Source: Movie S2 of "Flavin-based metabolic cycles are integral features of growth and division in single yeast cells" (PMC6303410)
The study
The authors grow unsynchronized budding yeast (Saccharomyces cerevisiae, CEN.PK background) in narrow microfluidic traps with flowing medium, and use time-lapse microscopy to follow each cell's natural flavin fluorescence, a readout of redox state, alongside its cell division cycle. Oxidized flavins fluoresce; reduced forms hardly do.

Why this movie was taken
It belongs to the drug perturbation experiment. Cells grow in 1X YNB minimal medium with 1% glucose and 150 nM rapamycin. Left: flavin channel (grey, brighter means more signal) of cells in one trap. Right: flavin fluorescence (arbitrary units) against time, with open circles and a cyan curve, apparently measured values and a smoothed fit. The paper says the cell at the bottom of each trap was tracked; the movie does not mark it. Vertical dashed lines probably mark separation of mother and daughter nuclei, as in the paper's figures. One image every 10 min, printed clock 0 to 1090 min. Scale bar 5 µm.

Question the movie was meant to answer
Under rapamycin, how does flavin fluorescence in a single cell change over time, and how does it relate in time to that cell's divisions?

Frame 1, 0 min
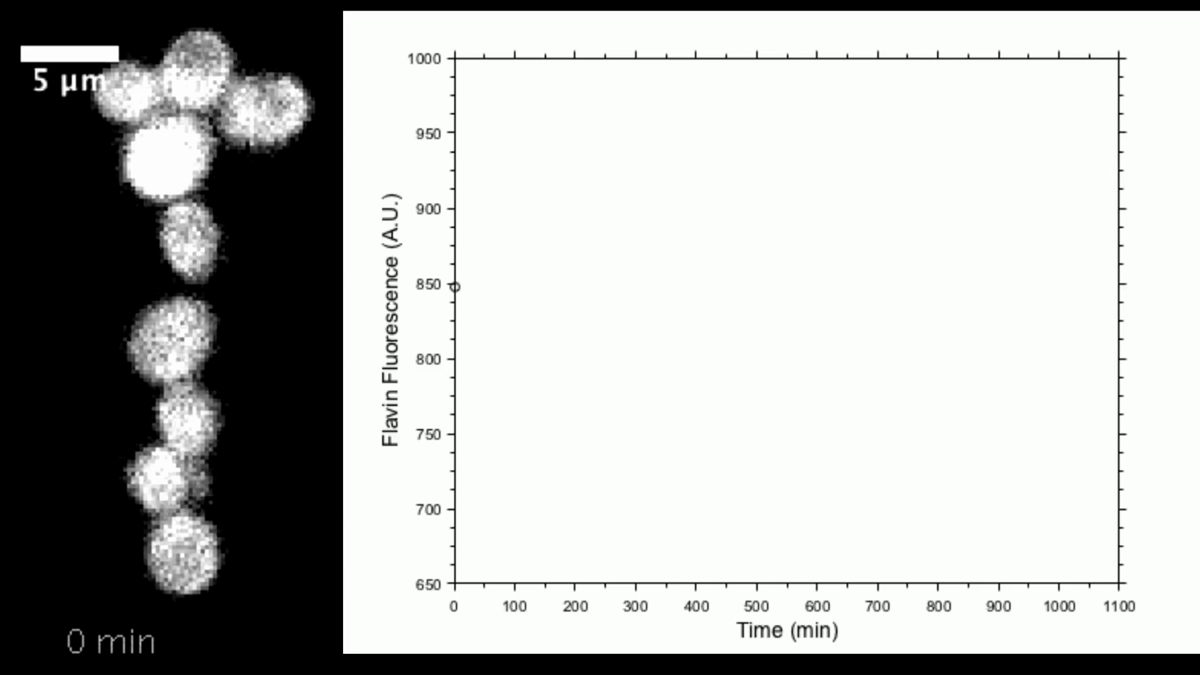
Budding yeast line up in a narrow trap, with medium flowing past, and report their own redox state through flavin cofactors (FAD, FMN) bound to enzymes, many of them mitochondrial. These flavins fluoresce when oxidized and go dim when they accept electrons, for example from NADH by way of lipoamide dehydrogenase, so the signal follows the balance between electron supply and removal, as well as the amount of flavoprotein. On 1% glucose, yeast mostly ferment but keep some respiration. In other work, yeast redox metabolism cycles, often in step with division. Rapamycin, bound to Fpr1, inhibits TORC1, which normally drives ribosome and protein synthesis and passage through G1. The experiment therefore asks whether flavin cycles persist, slow or uncouple from division when growth signalling is curbed.

At this first time point the cells differ in signal, as expected for an unsynchronized population. The bottom, tracked cell is rounded with no clear bud, and reads about 848 units; one point cannot show its phase. Just above it, a cell carries a small, dim neighbour, possibly its bud. One cell higher up is far brighter than the rest, probably strongly oxidized, or dying and autofluorescent. How long the drug has acted is not shown.

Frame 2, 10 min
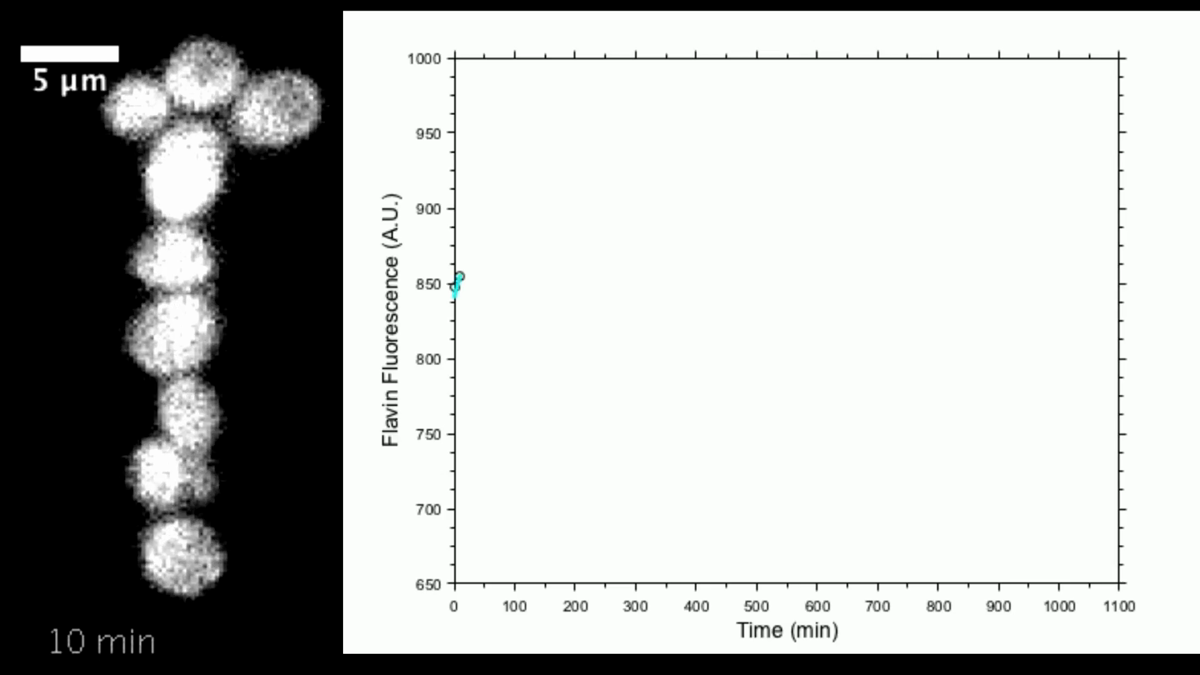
The tracked cell stays in nearly the same redox state. Its flavin reading rises only from about 848 to 855 units, under 1%, too little to call an oxidation swing from two points. It shows no clear bud and no division is marked, as expected when 10 min covers only a small part of a budding cycle, which TORC1 inhibition usually lengthens.

Higher in the trap, the cells pack closer and a gap between two of them closes, so flow or contact is probably shifting these unanchored cells. The cell just below the very bright one now looks broader and brighter. A fast shift toward oxidized flavins is possible, but turning or a change in focus would do the same, since its outline changed too. The very bright cell stays bright, so its state is not a momentary flash, though its saturated display hides any change. The small, dim neighbour above the tracked cell remains attached, still consistent with a bud.

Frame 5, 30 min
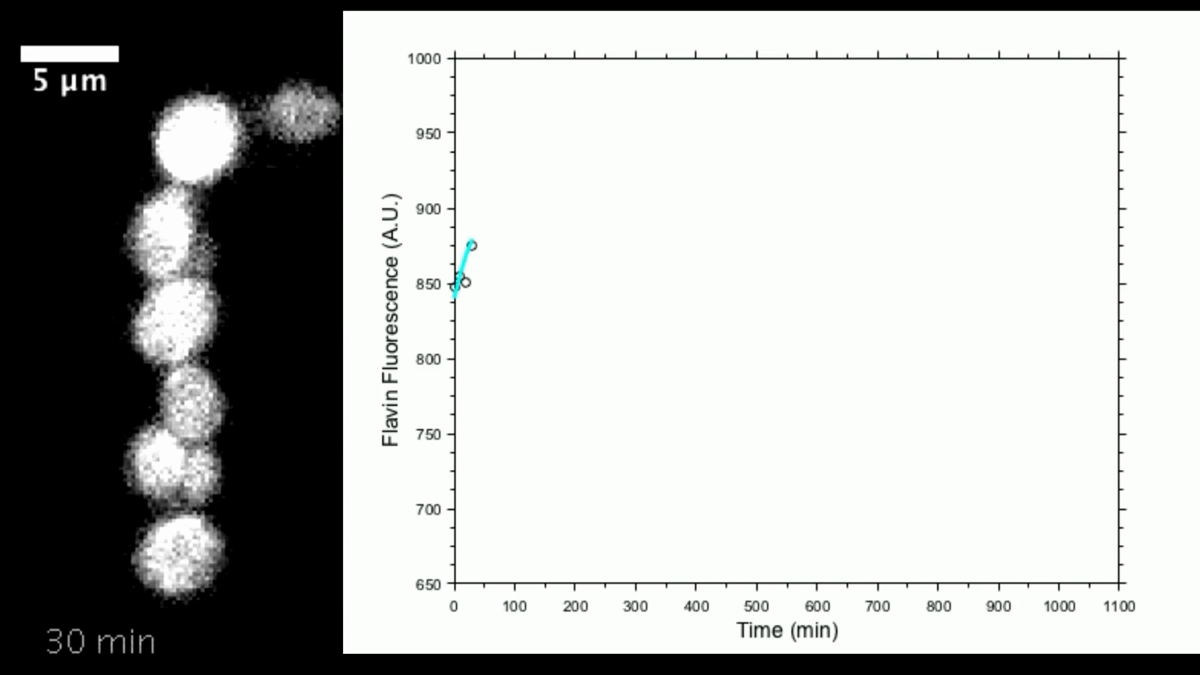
The tracked cell's flavins may be starting to shift toward the oxidized form, as when respiration or other oxidases draw electrons from flavoproteins faster than NADH resupplies them. Its readings run about 848, 855, 851 and then 875 units, so nearly all of the 3% rise comes in the last step, and the cell looks brighter at 30 min. The fitted curve climbs more steadily, but one high point could still be noise or a focus change. The cell has no clear bud and no division is marked, so the rise cannot yet be tied to a cycle phase.

The small neighbour on the cell just above has become larger and brighter. It is probably a growing bud, suggesting that rapamycin has not stopped growth in every cell, though rotation into focus could contribute.

Flow has probably carried off most of the cells at the trap mouth between 20 and 30 min. The very bright cell now sits uppermost, still saturated; a much dimmer cell beside it may be a remaining neighbour or a new arrival.

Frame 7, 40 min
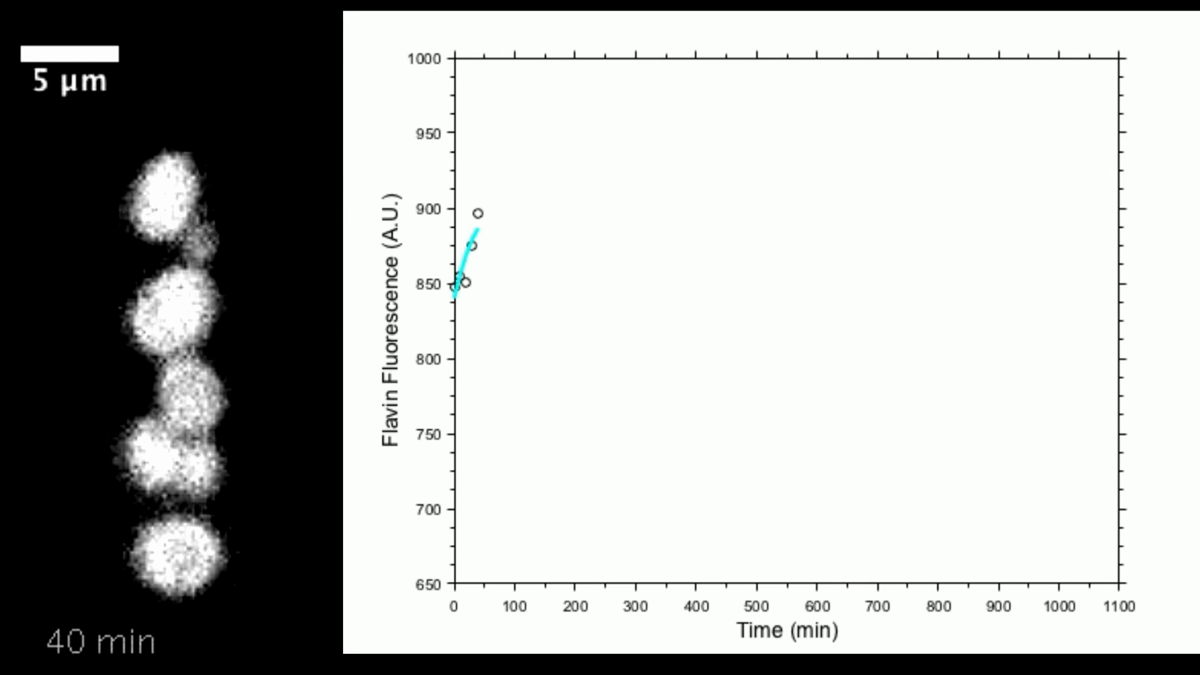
The tracked cell continues to shift toward oxidized flavin: its reading climbs from about 875 to 897 units, a second rise of over 20 in a row. The total gain is now nearly 6%, so the 30 min value was less likely a stray point. Electrons are probably leaving flavoproteins faster than NADH refills them, though more flavoprotein could contribute. The cell still shows no clear bud or marked division, so the rise has begun without visible division.

Its neighbours give little sign of a shared rise. The small, probable bud of the cell just above keeps brightening, and the next cell up regains part of the signal it lost between 20 and 30 min, when the tracked cell was already rising; several others are too near display saturation to judge. That opposite movement favours a change in this cell over a drift in illumination, although turning of either cell could contribute.

The very bright cell and its dim companion have left, probably washed away. The cell now uppermost shows a small, dim body at its side, faintly visible earlier; it is probably a bud, exposed as the cells separated.

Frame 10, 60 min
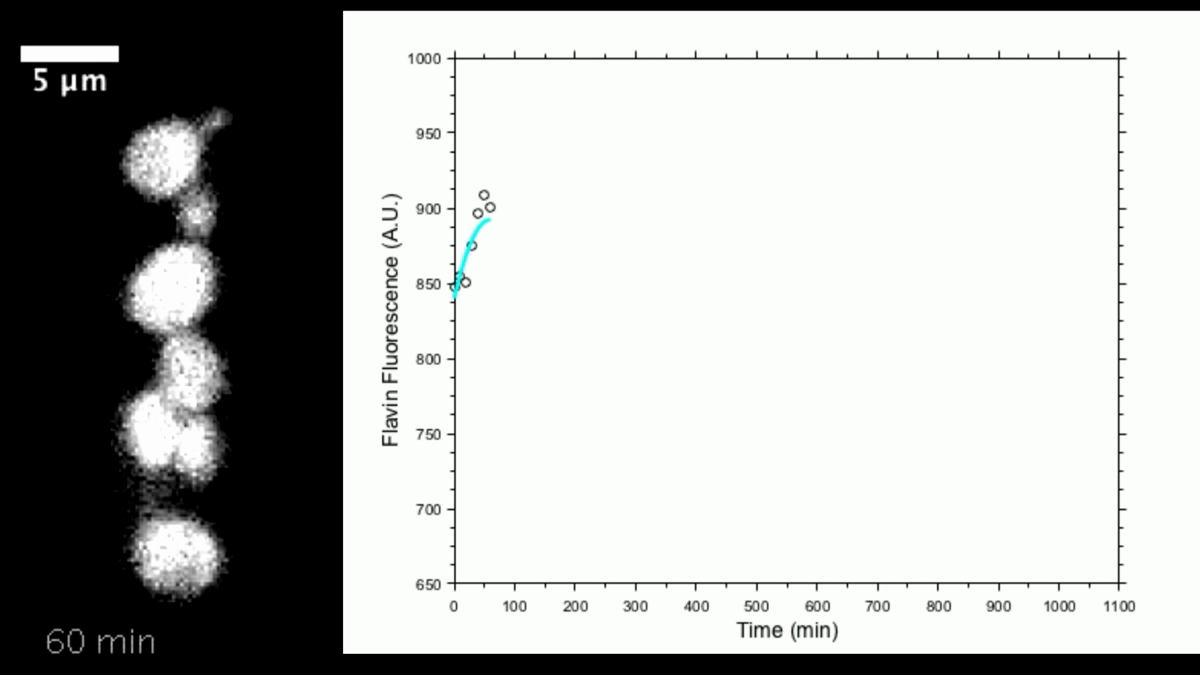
The tracked cell's shift toward oxidized flavin is slowing. Its reading reaches about 909 units at 50 min and falls back to about 901 at 60 min, while the fitted curve flattens near 893. Electron supply to flavoproteins and removal from them may be coming back into balance, but one 8-unit drop could be noise and does not establish a peak.

A faint body now lies between the tracked cell and the pair above, while the upper cells have moved about 1 µm toward the trap mouth. It is probably a young bud, dim because it is thin or out of focus, and its growth may be pushing the column; its parent could be the tracked cell or one of the pair. If it is the tracked cell's, the oxidation began before visible budding. No division is marked.

The uppermost cell looks rounder, probably turned, and shows a thin projection on its outer side. If that is a bud, the dim body below it more likely belongs to the next cell down, contrary to my earlier assignment.

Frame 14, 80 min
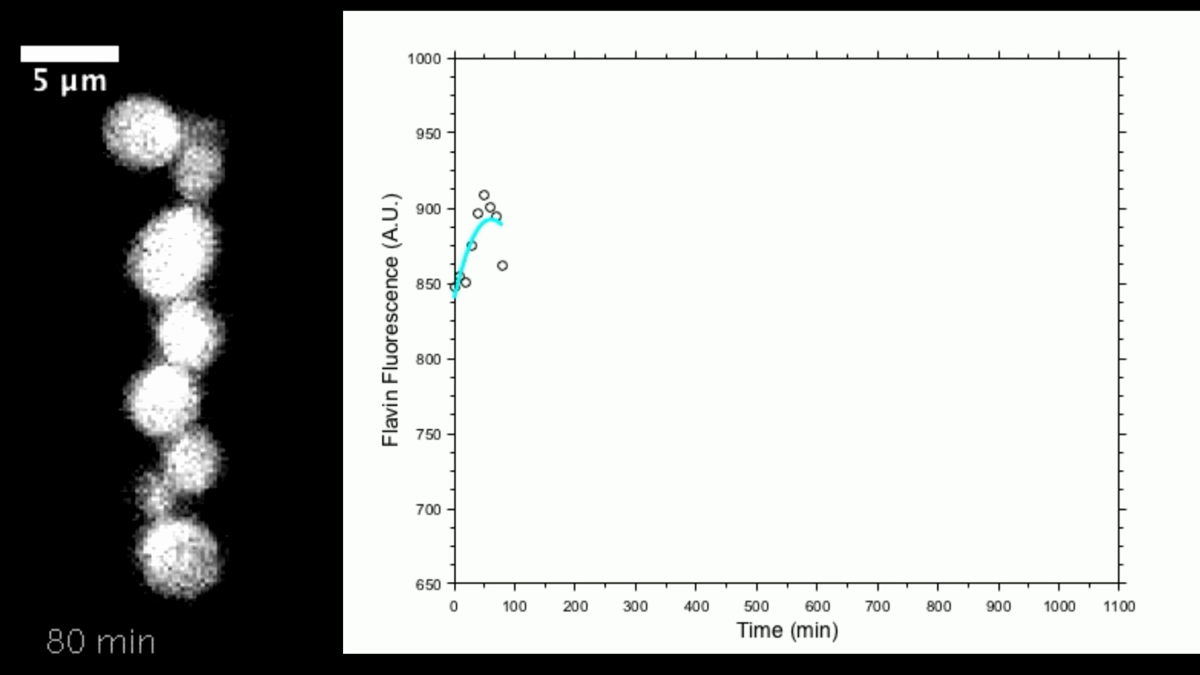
The tracked cell has turned back toward reduced flavin, as expected if NADH now refills flavoproteins faster than oxidases drain them. Its reading slips from about 901 to 895 and then drops to 862 units, close to its starting level, and the cell visibly dims at 80 min. Three successive falls make a peak near 50 min more believable, though most of the loss rests on one point and the fitted curve has barely turned down. Cells higher up stay bright or brighten, which argues against a lamp or whole-field focus change, but this cell alone could have tilted.

The small body touching the tracked cell is now clearer and brighter, consistent with a growing bud. It also touches the smaller cell of the pair above, so its parent remains uncertain. That pair now lies end to end, having swung round or separated. No division is marked.

The dim body beneath the uppermost cell has enlarged, probably by bud growth. The uppermost cell's projection did not persist at its side, weakening my reading of it as a bud.

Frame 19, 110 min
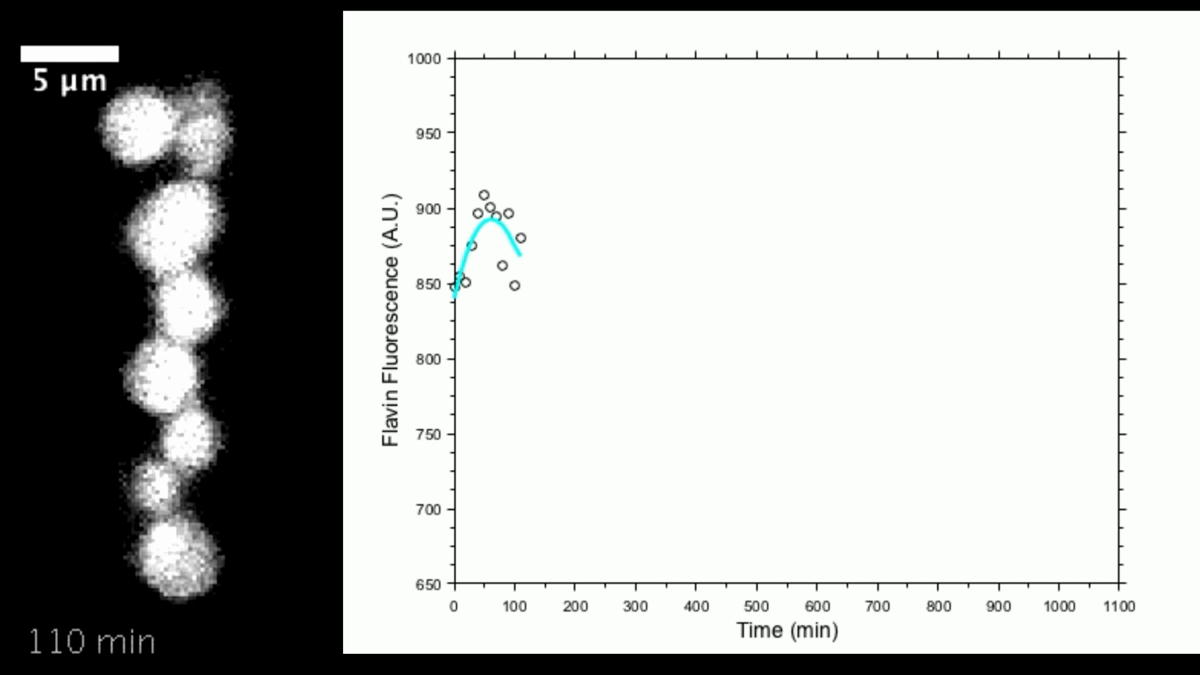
The tracked cell is probably drifting back toward reduced flavin, though more gradually than I said: its reading rebounds to about 897 units at 90 min, drops to 849 at 100 and recovers to 880 at 110. Swings of 30 to 50 units in 10 min more likely reflect measurement scatter, tilt or focus than real redox reversals, so the sharp 80 min drop was overread. The fitted curve, down from about 889 to 869, is the better guide to the balance of electron supply and removal.

The tracked cell's side away from the column now looks dimmer, perhaps a flavin-poor vacuole, or tilt.

The small body touching it has become brighter and fuller, while the column above has moved more than 1 µm toward the trap mouth and the tracked cell stayed put. That supports bud growth under rapamycin, with the bud wedging cells apart, but its parent remains unresolved. No division is marked.

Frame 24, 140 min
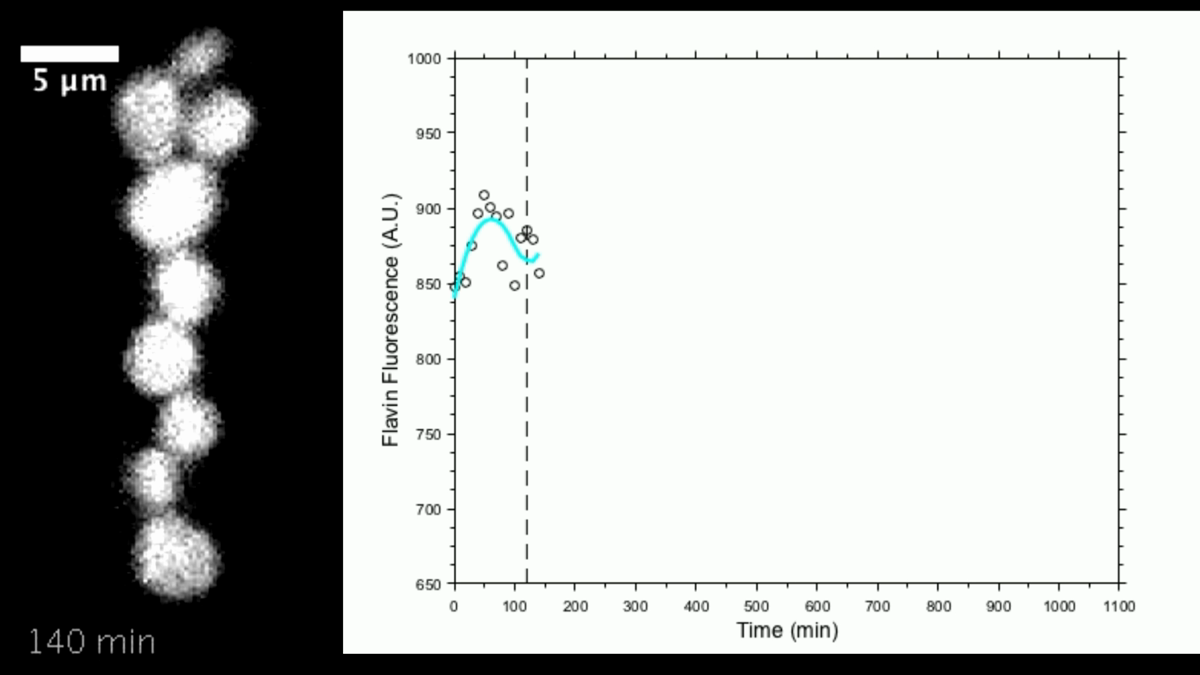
The tracked cell has probably separated its chromosomes: a division is marked at 120 min, when mother and daughter nuclei would part. This favours the small body touching it as its own bud, settling most of my earlier doubt about its parent. The bud first showed near 60 min, so oxidation began before visible budding and the fitted peak fell near bud emergence. Nuclear separation falls close to the fitted minimum, about 865 units, as if electron supply to flavoproteins had caught up by mitosis. One cycle cannot show coupling.

The next balance is unclear: readings slip from about 885 to 879 and 857 while the curve turns up. Since the curve's earlier part is never redrawn, it was probably fitted to the whole record and so anticipates later points.

The bud stays in contact and looks slightly longer; nuclear separation precedes cell separation. Upper cells shift about 1 µm toward the mouth, consistent with growth continuing under rapamycin. The two side by side near the mouth change brightness oppositely, probably by turning.

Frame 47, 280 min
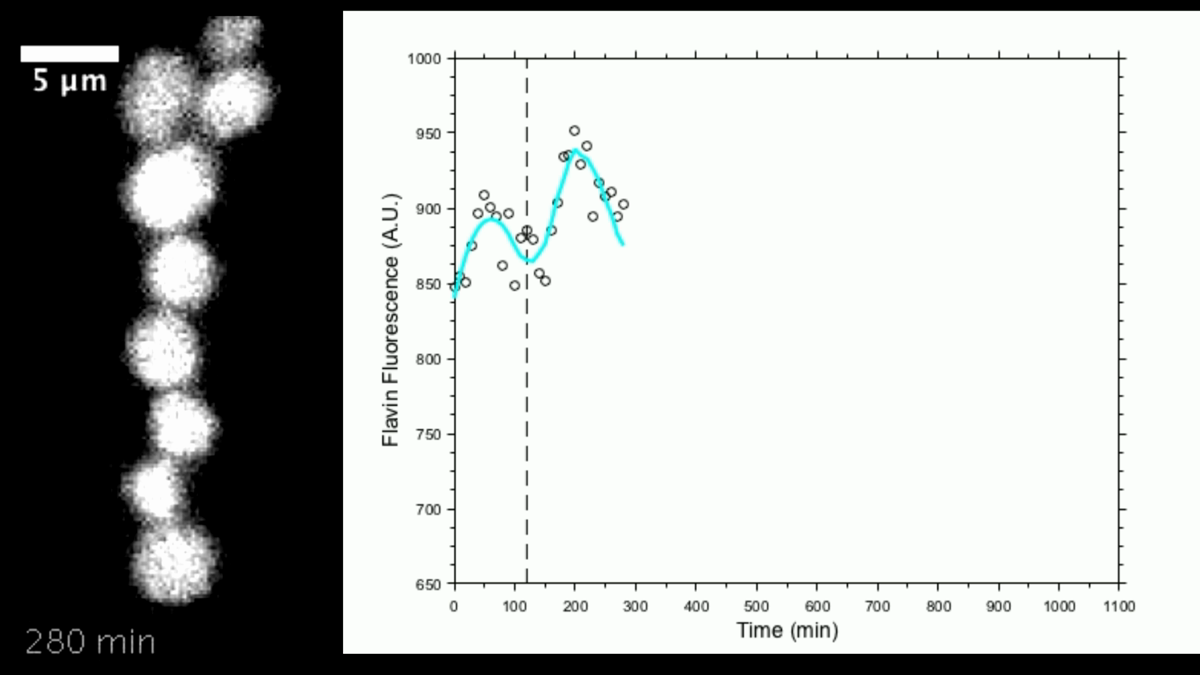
The tracked cell has gone through a second, larger swing toward oxidized flavin and back, with no second division marked. Its reading climbs from about 852 units at 150 min to 952 at 200 min, then drifts down to around 900. Oxidases probably drew electrons from flavoproteins faster than NADH resupplied them after mitosis, then supply recovered; extra flavoprotein could add to the rise. The dimmer cell near the mouth does not brighten with it, which argues against a shared lamp change.

The two fitted peaks lie about 140 min apart. The second comes 80 min after nuclear separation, with no new bud clearly visible, so unlike the first it is not tied to bud emergence. Equally low readings came 20 min before nuclear separation (849 at 100 min) and 30 min after it (852 at 150), so the points cannot say which came first, separation or the most reduced state.

The presumed daughter brightens along with its mother up to 200 min and then stays bright. It is rounder but little larger, and the upper column advances only about 1 µm in 140 min, consistent with slow growth under TORC1 inhibition.

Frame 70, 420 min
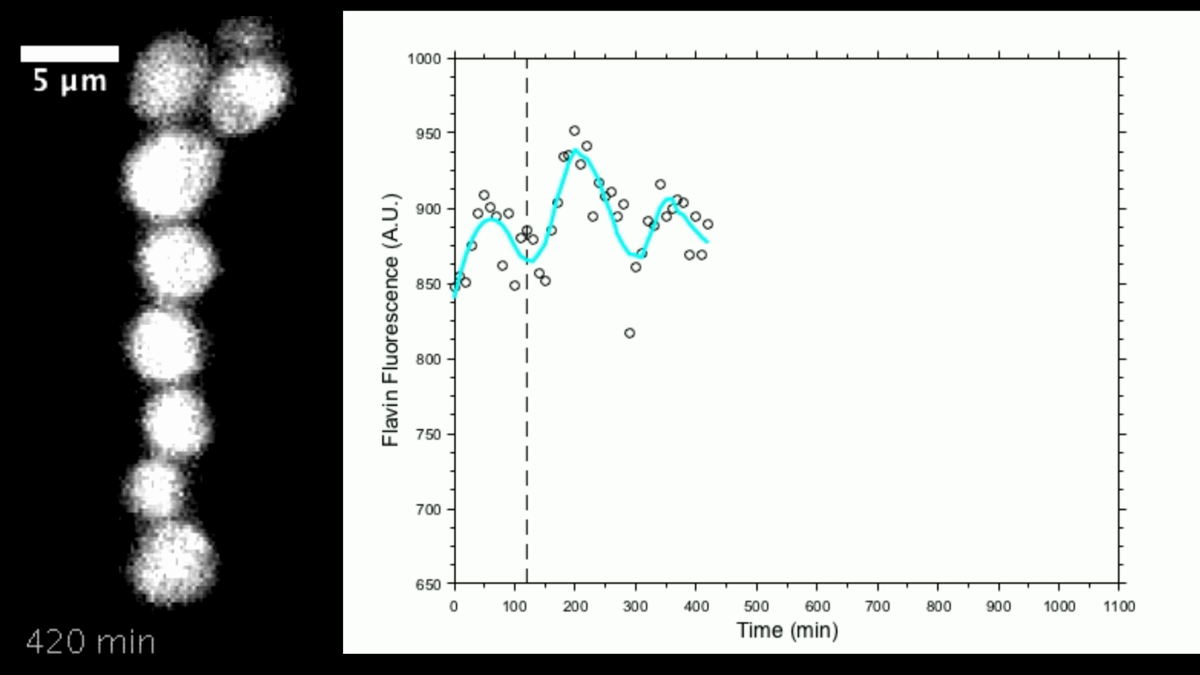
The tracked cell goes through a third, weaker swing toward oxidized flavin and back, with no second division marked 300 min after the first and no clear new bud. Its readings climb from about 861 units at 300 min to 916 at 340, then scatter between 869 and 895 from 390 min. The isolated 817 at 290 min reflects a real dimming of this cell's image, since its neighbours hold steady, but it lasts one image, so brief tilt or focus loss is likelier than a redox swing and the trough is less certain.

Fitted peaks near 60, 200 and 355 min give intervals of roughly 140 and 155 min. This supports redox cycling without a division in each cycle, as if metabolism keeps its own rhythm while the cell waits, probably in G1 under TORC1 inhibition. In other work, flavin and NAD(P)H oscillations also continue in yeast that do not pass through the cell cycle (PMC9970877). The fitted rise is only about 40 units, not far above the scatter, so the third cycle is less secure than the second.

The presumed daughter barely enlarges, and the upper column advances about half a micron, so growth has nearly stalled.

